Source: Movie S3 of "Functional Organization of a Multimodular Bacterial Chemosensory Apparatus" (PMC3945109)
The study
M. xanthus is a rod-shaped social bacterium that moves on surfaces without flagella. Its genome encodes eight chemosensory systems and 21 chemoreceptors (MCPs). The authors delete these genes, compare their sequences, and tag the receptors with a fluorescent protein to ask how they are arranged in cells.

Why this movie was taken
It is one of three example movies of different tagged receptors in live cells. Here the receptor McpM, predicted from sequence to have seven transmembrane segments, is fused to eGFP at its own chromosomal locus. There is a single greyscale fluorescence panel; brightness reports McpM-GFP. Many cells are in view, lying on a thin agar pad or under agarose, imaged with a 100x objective. The file has 11 frames. The paper's typical time-lapses were one frame every 30 s for 20 min or every 5 s for 3 min; which applies here is not stated. No clock or scale bar is visible in the two frames seen.

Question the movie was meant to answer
Where in the cells is the McpM-GFP signal, and does its position within a cell change over time?

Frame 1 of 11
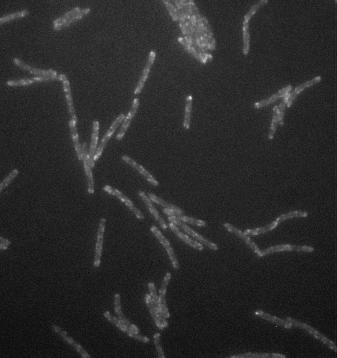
These Myxococcus xanthus rods, lying singly, in end-to-end or touching groups and in one dense raft, each carry the receptor McpM fused to eGFP and made from its own locus, so its amount should be near natural. In bacteria generally, a chemoreceptor passes a stimulus to the kinase CheA through the adaptor CheW, and thousands of receptors often pack into arrays, classically at the poles as in E. coli. In M. xanthus, the Frz system uses such signalling to set how often gliding cells reverse, although its own receptor, FrzCD, is cytoplasmic and clusters on the nucleoid (PMC5716589). McpM's seven predicted transmembrane segments should instead anchor it in the inner membrane, and the movie asks where it gathers there and whether those gatherings move.

At this moment McpM-GFP is spread along the whole length of nearly every cell as an uneven, patchy signal. Several isolated rods have flat-topped cross-sections with slightly brighter edges, which fits a membrane protein. Small brighter patches sit along the flanks and at some poles. One short isolated cell has a distinct spot at one end, about 1.8 times as bright as its body, but most rods lack such a spot, so a single polar array is not the rule. Some of the diffuse glow could be autofluorescence, and overlapping cells add their light together. One frame cannot tell whether the patches are stable clusters or passing fluctuations.

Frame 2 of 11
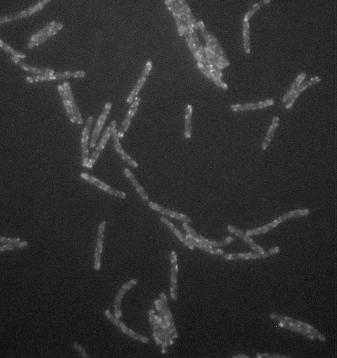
The rods are gliding, mostly along their long axes, and McpM-GFP travels with them as an uneven signal along the whole cell body. Loose groups have broken up and rejoined, and the dense raft has pushed its tip forward and opened a gap between files of cells. Other rods barely moved, so motility differs from cell to cell. Some shifts exceed half a cell length, which at about 2 µm per minute and a cell length near 5 µm (PMC10803039) suits 30 s or more between frames better than 5 s.

The short isolated cell advanced about a third of its length, away from its bright pole. The point of that polar spot is a little dimmer, but the pole as a whole keeps almost the same enrichment over the body and is still the brightest part of the cell. A receptor cluster can therefore stay at a trailing pole while the cell moves, although one interval says little about how long it lasts. The smaller flank patches look different from before; receptor movement, cell rolling or a focus change could each alter them. Two frames cannot show whether any rearrangement is linked to reversals.

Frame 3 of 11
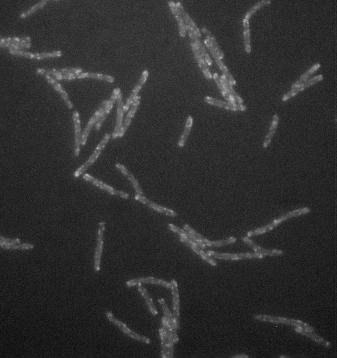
The gliding cells keep their whole-length, patchy McpM-GFP while sliding past one another, so the receptor pattern is not tied to where a cell goes. Neighbours move independently: in the central chain, two rods have moved off together while the rod beyond them slid the opposite way, opening a gap. The raft has advanced and thinned into looser files, with one cell now angled off its tip. Several lone rods hardly moved. M. xanthus cells may be driven by type IV pili or by gliding motors, and these frames cannot separate the two.

Some poles do stay bright across the interval. One rod seems to lead with a bright pole, while another, the upper rod of the steep pair near the centre, slid about a quarter of its length away from its bright pole, so enrichment does not simply mark the front or rear. The short cell moved on by about a third of its length, and its brighter end is still the trailing one.

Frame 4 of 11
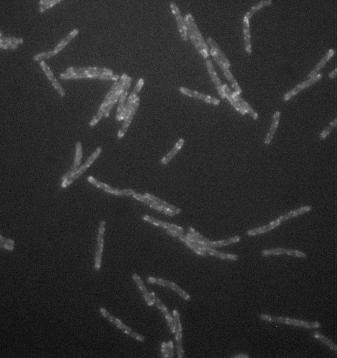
The cells keep gliding, and at least one bright McpM-GFP pole moves with its cell instead of redistributing. The short lone cell ran most of its own length in the direction it was already going, and its trailing end is still the brighter one, with a fainter spot at its leading pole. The bright-poled rod moved the other way round, bright end first, though a neighbour now lies against that pole and may add its light. This supports enrichment not marking front or rear. Part of the receptor is probably held in longer-lived polar clusters, while patches along the flanks remain too small and crowded to follow.

Contacts also dissolve and form. The cell angled off the raft has slid free, and in the pair above the nearly still short rod, one cell slid forward along the other, which stayed put. The short cell travelled alone, so it needed no neighbour contact; in other work, gliding motors can drive isolated cells. I see no clear reversal.

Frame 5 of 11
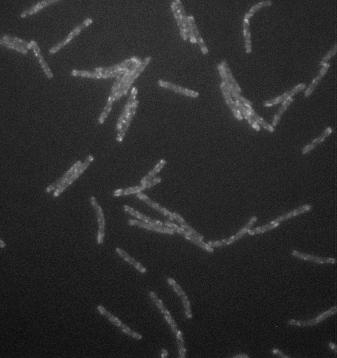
The cells keep sliding and regrouping while McpM-GFP stays spread along their bodies. The short lone cell continued in the same direction by about its own length until it met a neighbour, and its trailing pole still holds a bright spot, though a less prominent one than at the start. That strengthens the case for a longer-lived polar cluster. Flank patches change more: in the lone rod that left the raft, which slid about half its length, the spots near its rear end merged into a more even signal. Receptor exchange could do this, but so could rolling or focus.

One lone rod below the central file, almost still until now, has most likely slid about half its length and bent. It touched no neighbour beforehand, so its stillness was a pause rather than lost motility, and contact was not needed to end it. Contacts still shape paths. Two rods that met in a V now lie side by side, and the file of cells in the upper-left group has turned up over the diagonal cells there, probably because flexible rods are steered along one another. The raft itself has split in two. Two touching, nearly still rods show that cell contact alone does not trigger movement. Larger displacements make some identities uncertain, so I cannot call a reversal.

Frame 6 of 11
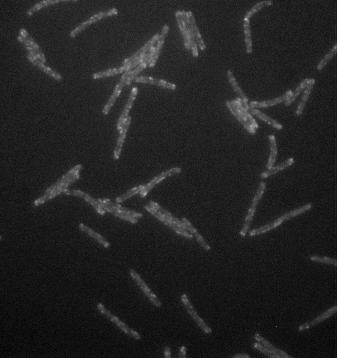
The cells keep gliding while their groups dissolve and reform, and McpM-GFP stays spread along every rod. The dense file toward the right side, which came from the raft, has broken up: several cells are now packed flank to flank, one trails from them, another diverges, and a rod from outside has slid in to meet them. In the steep pair below the upper-left group, the two cells have exchanged roles. The rod with the bright upper pole, which had been gliding about a quarter of its length per interval, has stopped, while its partner, which had barely moved, now slides on along it until they lie almost end to end. Pausing and moving are thus states that one cell can switch between, and adhesion between these cells is weak enough to allow independent motion.

The lone rod that had left the raft slid about half its length into contact with the upper-left group. Distinct patches show along its body again, so their earlier merging may reflect focus or rolling rather than lost clusters. In the nearly still, bent pair of end-touching rods, the junction remains bright. Again, the larger jumps leave reversals unresolved.

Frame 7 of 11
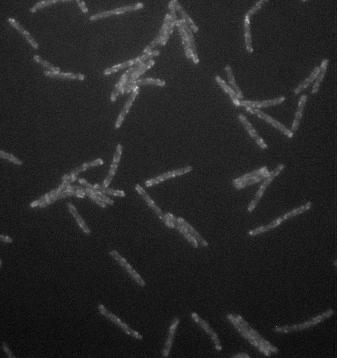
The cells keep gliding independently, and groups held only by contact come apart. The compact pack has opened, with rods now apparently lying toward opposite sides of its former position, and the cluster at the far left has separated into a single rod and a touching pair. In the steep pair below the upper-left group, the moving cell carried on in the same direction until a clear gap opened, while its bright-poled partner all but stayed put. Lone rods lower down glided in opposite directions, so nothing here suggests a shared heading.

McpM-GFP remains spread along every cell, and some poles keep their enrichment. The paused partner's upper pole is still bright, though it now touches neighbouring cells that may add light. The isolated rod near the centre probably slid forward with its bright pole trailing. This fits longer-lived polar clusters on a patchy membrane background.

The bent, nearly still "pair" again kept its whole outline and its bright junction; it could be one long cell nearing division, in which case its stillness says little about cell contact. Reversals remain unresolved.

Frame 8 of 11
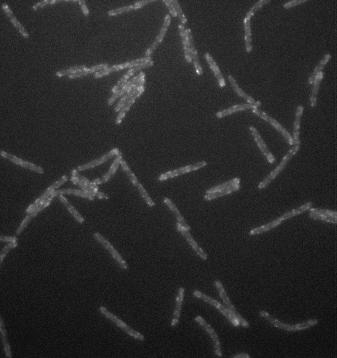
The cells keep gliding, and McpM-GFP enrichment at some poles travels with them. A rod at the upper right junction probably slid out of its contacts, and the pole that had touched its neighbours is still bright now that it lies free and trailing, so overlapping cells cannot explain that brightness. The isolated rod near the centre advanced about a third of its length in the same direction, again with its brighter pole trailing. Both suggest receptor clusters that last across an interval, on top of patchy membrane signal.

Neighbours do not always part: the two-cell bundle beside the crossing rod, right of centre, slid away almost as a unit, while that rod moved the other way. By contrast, the side-by-side bundle at the bottom splayed into two crossing rods. In the upper-left group, cells have packed flank to flank beside the paused, bright-poled rod, which has crept only about a tenth of its length, away from the direction it took before it paused. Side contact thus probably permits shared movement without enforcing it. The lone rod to the lower left hardly moved, and I cannot confirm a reversal.

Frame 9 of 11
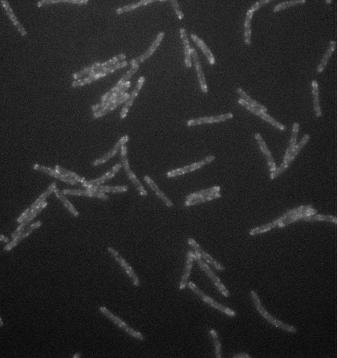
The cells keep gliding, and shared movement ends as easily as it starts. In the flank-to-flank pack of the upper-left group, most rods slid away together while the outermost one edged the opposite way and peeled off, so cells in close side contact can be driven in opposite directions. That outermost rod is probably the paused, bright-poled cell of the earlier steep pair. It has crept again, against its original heading, so the bright pole that once trailed now leads. Two slow steps make a reversal likely, but its identity inside the pack is not certain. The two-cell bundle near the centre, by contrast, again travelled as a unit, and the end-to-end rods below it probably drew apart in opposite directions.

McpM-GFP remains patchy along every cell. The isolated central rod advanced again with its brighter pole trailing, whereas a rod that slid free of the right-hand junction led with its brighter pole, further evidence that enrichment does not mark the front. The bright point at the tip of one upper rod lost about a quarter of its brightness as that rod moved forward, a change that focus or rolling could explain. The bent, nearly still unit at the upper right shifted for the first time, about 8% to 15% of its visible length toward its upper arm, with its bright junction intact.

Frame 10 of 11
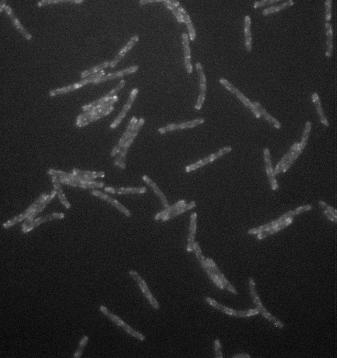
The cells keep gliding on independent courses, and at least one has changed direction. The rod that peeled off the upper-left pack lies free in both frames. It now slides about a third of its length the same way as the pack, after edging the opposite way in the last interval. Its upper pole stays bright through the turn, leading before and trailing now. In this cell, then, McpM enrichment did not switch poles with the direction of movement, unlike MglA and MglB, which exchange poles when cells reverse (PMC3441718). One cell and modest steps make this a strong candidate rather than proof.

The bent unit at the upper right has come apart: its upper arm is no longer attached, and the lower half has slid back to its old place. This could be two touching cells parting or daughters separating, so the small back-and-forth may be a pull and release rather than a reversal. In the right-hand side-by-side pair, the partners slid in opposite directions until they lie almost end to end. The central two-cell bundle travelled again, but its members are now staggered, so they are not rigidly joined.

McpM-GFP remains patchy along every body. The isolated central rod still trails its bright pole, whereas the rod just above it advanced with its brighter pole leading. The lower-left rod stayed put.

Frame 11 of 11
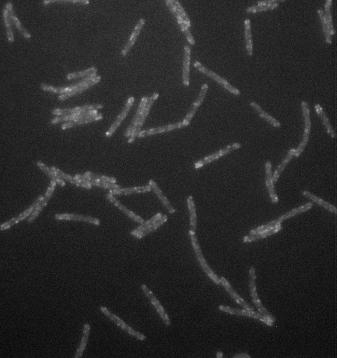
The cells keep gliding independently to the end, and McpM-GFP stays spread along each body. The overlapping pair below the upright central rod slid apart in opposite directions until nearly end to end, and the long rod above the isolated central rod left its end-touching partner, which stayed put. Two tight packs each travelled together, though the flank-to-flank one became staggered. The rod that changed direction, now well clear of that pack, went on by about a fifth of its length the same way, so its new heading has lasted two intervals. Its upper pole still trails and is still bright, while its leading pole has sharpened into a brighter spot; focus or rolling could contribute to that.

The isolated central rod still trails its bright pole, while the departing long rod leads with its brighter one. The lower half of the former bent unit remains in place, apart from a small further slide, with a bright pole where the junction had been.

Overall, McpM appears distributed over the membrane in patches, with some persistent polar enrichment that travels with cells and no fixed relation to direction. Whether flank patches move within cells remains unresolved at this interval.

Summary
McpM, anchored in the inner membrane, should pass stimuli through CheW and CheA as other chemoreceptors do; the movie shows only its placement. No clock is visible, so times are frame numbers. Lone rods typically move a fifth to two thirds of a cell length per frame, which at about 2 µm per minute for a 5 µm cell (PMC10803039) means at least about 30 s per frame, or 5 min or more in all. In frames 1–11 McpM-GFP lies unevenly along the whole of each rod, with small patches and some brighter poles. Cells glide along their long axes throughout. The raft at the top thins, splits and breaks into files and packs (frames 1–6), and contacts form and dissolve to the end. The short lone cell travels with its bright pole trailing (frames 1–5), its enrichment over the body falling from about 1.8 to 1.4 times, and the isolated central rod also trails its bright pole (about frames 7–11). Other rods lead with theirs. Some cells hardly move, notably the lower-left rod, which stays within about a fifth of its length throughout; two others were still through about frame 4 and then glided. One rod probably reversed: it glided one way (frames 1–5), paused, crept back (6–9) and then resumed its first heading (9–11). Its last change of direction is seen while it lies free; its identity within a pack in frame 8 is less sure.

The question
The movie answers this partly. Location is clear in every frame: McpM-GFP is spread along the cell body in patches rather than confined to one pole or a single large cluster. The companion movies differ: Mcp7-GFP shows one dominant bright focus per cell, at or near a pole in early frames, and DifA-GFP many sharp puncta, with roughly 1.6 times the brightness variation seen here. Flat-topped cross-sections fit a membrane protein, though some even glow could be autofluorescence. Change over time is only partly resolved. Some polar enrichment persists and is carried along by the cell (frames 1–5 and 7–11), with no fixed relation to direction; in the rod that probably reversed, the same pole stayed bright. Single polar points also vary by about a quarter between frames (frames 8–9 and 10–11). Overall signal above background does not fall, so bleaching is not the reason. In still cells the flank pattern repeats only weakly from frame to frame, whereas puncta in a still DifA-GFP cell repeat strongly. The weak contrast, rolling, focus or receptor movement could each explain that, so movement of McpM within the cell is not shown.

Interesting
1. Polar enrichment trails in some rods and leads in others, and in one probable reversal the bright pole led and then trailed without switching ends. It may follow pole age or cluster history rather than the motility machinery, whose MglA and MglB change poles at reversals (PMC3441718). I am moderately sure of the pattern, in few cells. Test: track McpM-GFP with a leading-pole marker such as MglA through reversals and divisions.

2. Some rods stay nearly still while neighbours glide. An upright lone rod and one member of the steep central pair started gliding after about four still frames, so at least those were most likely paused, not immotile; the lower-left rod never left its place and could be paused longer, stuck or physiologically different. I am sure of the stillness, not its cause. Test: longer imaging with motor mutants and a viability dye. Such still cells, imaged fast in 3D, would also show whether flank patches move.

3. The bent unit near the upper right keeps its outline and bright midpoint through frame 8, shifts slightly in frame 9, and has lost its upper arm by frame 10, when the lower half slides back to its old place. Two touching cells may have parted, or a division finished and left McpM at the new poles. I am sure of the separation, with low confidence in its cause. Test: membrane dye or FtsZ label.

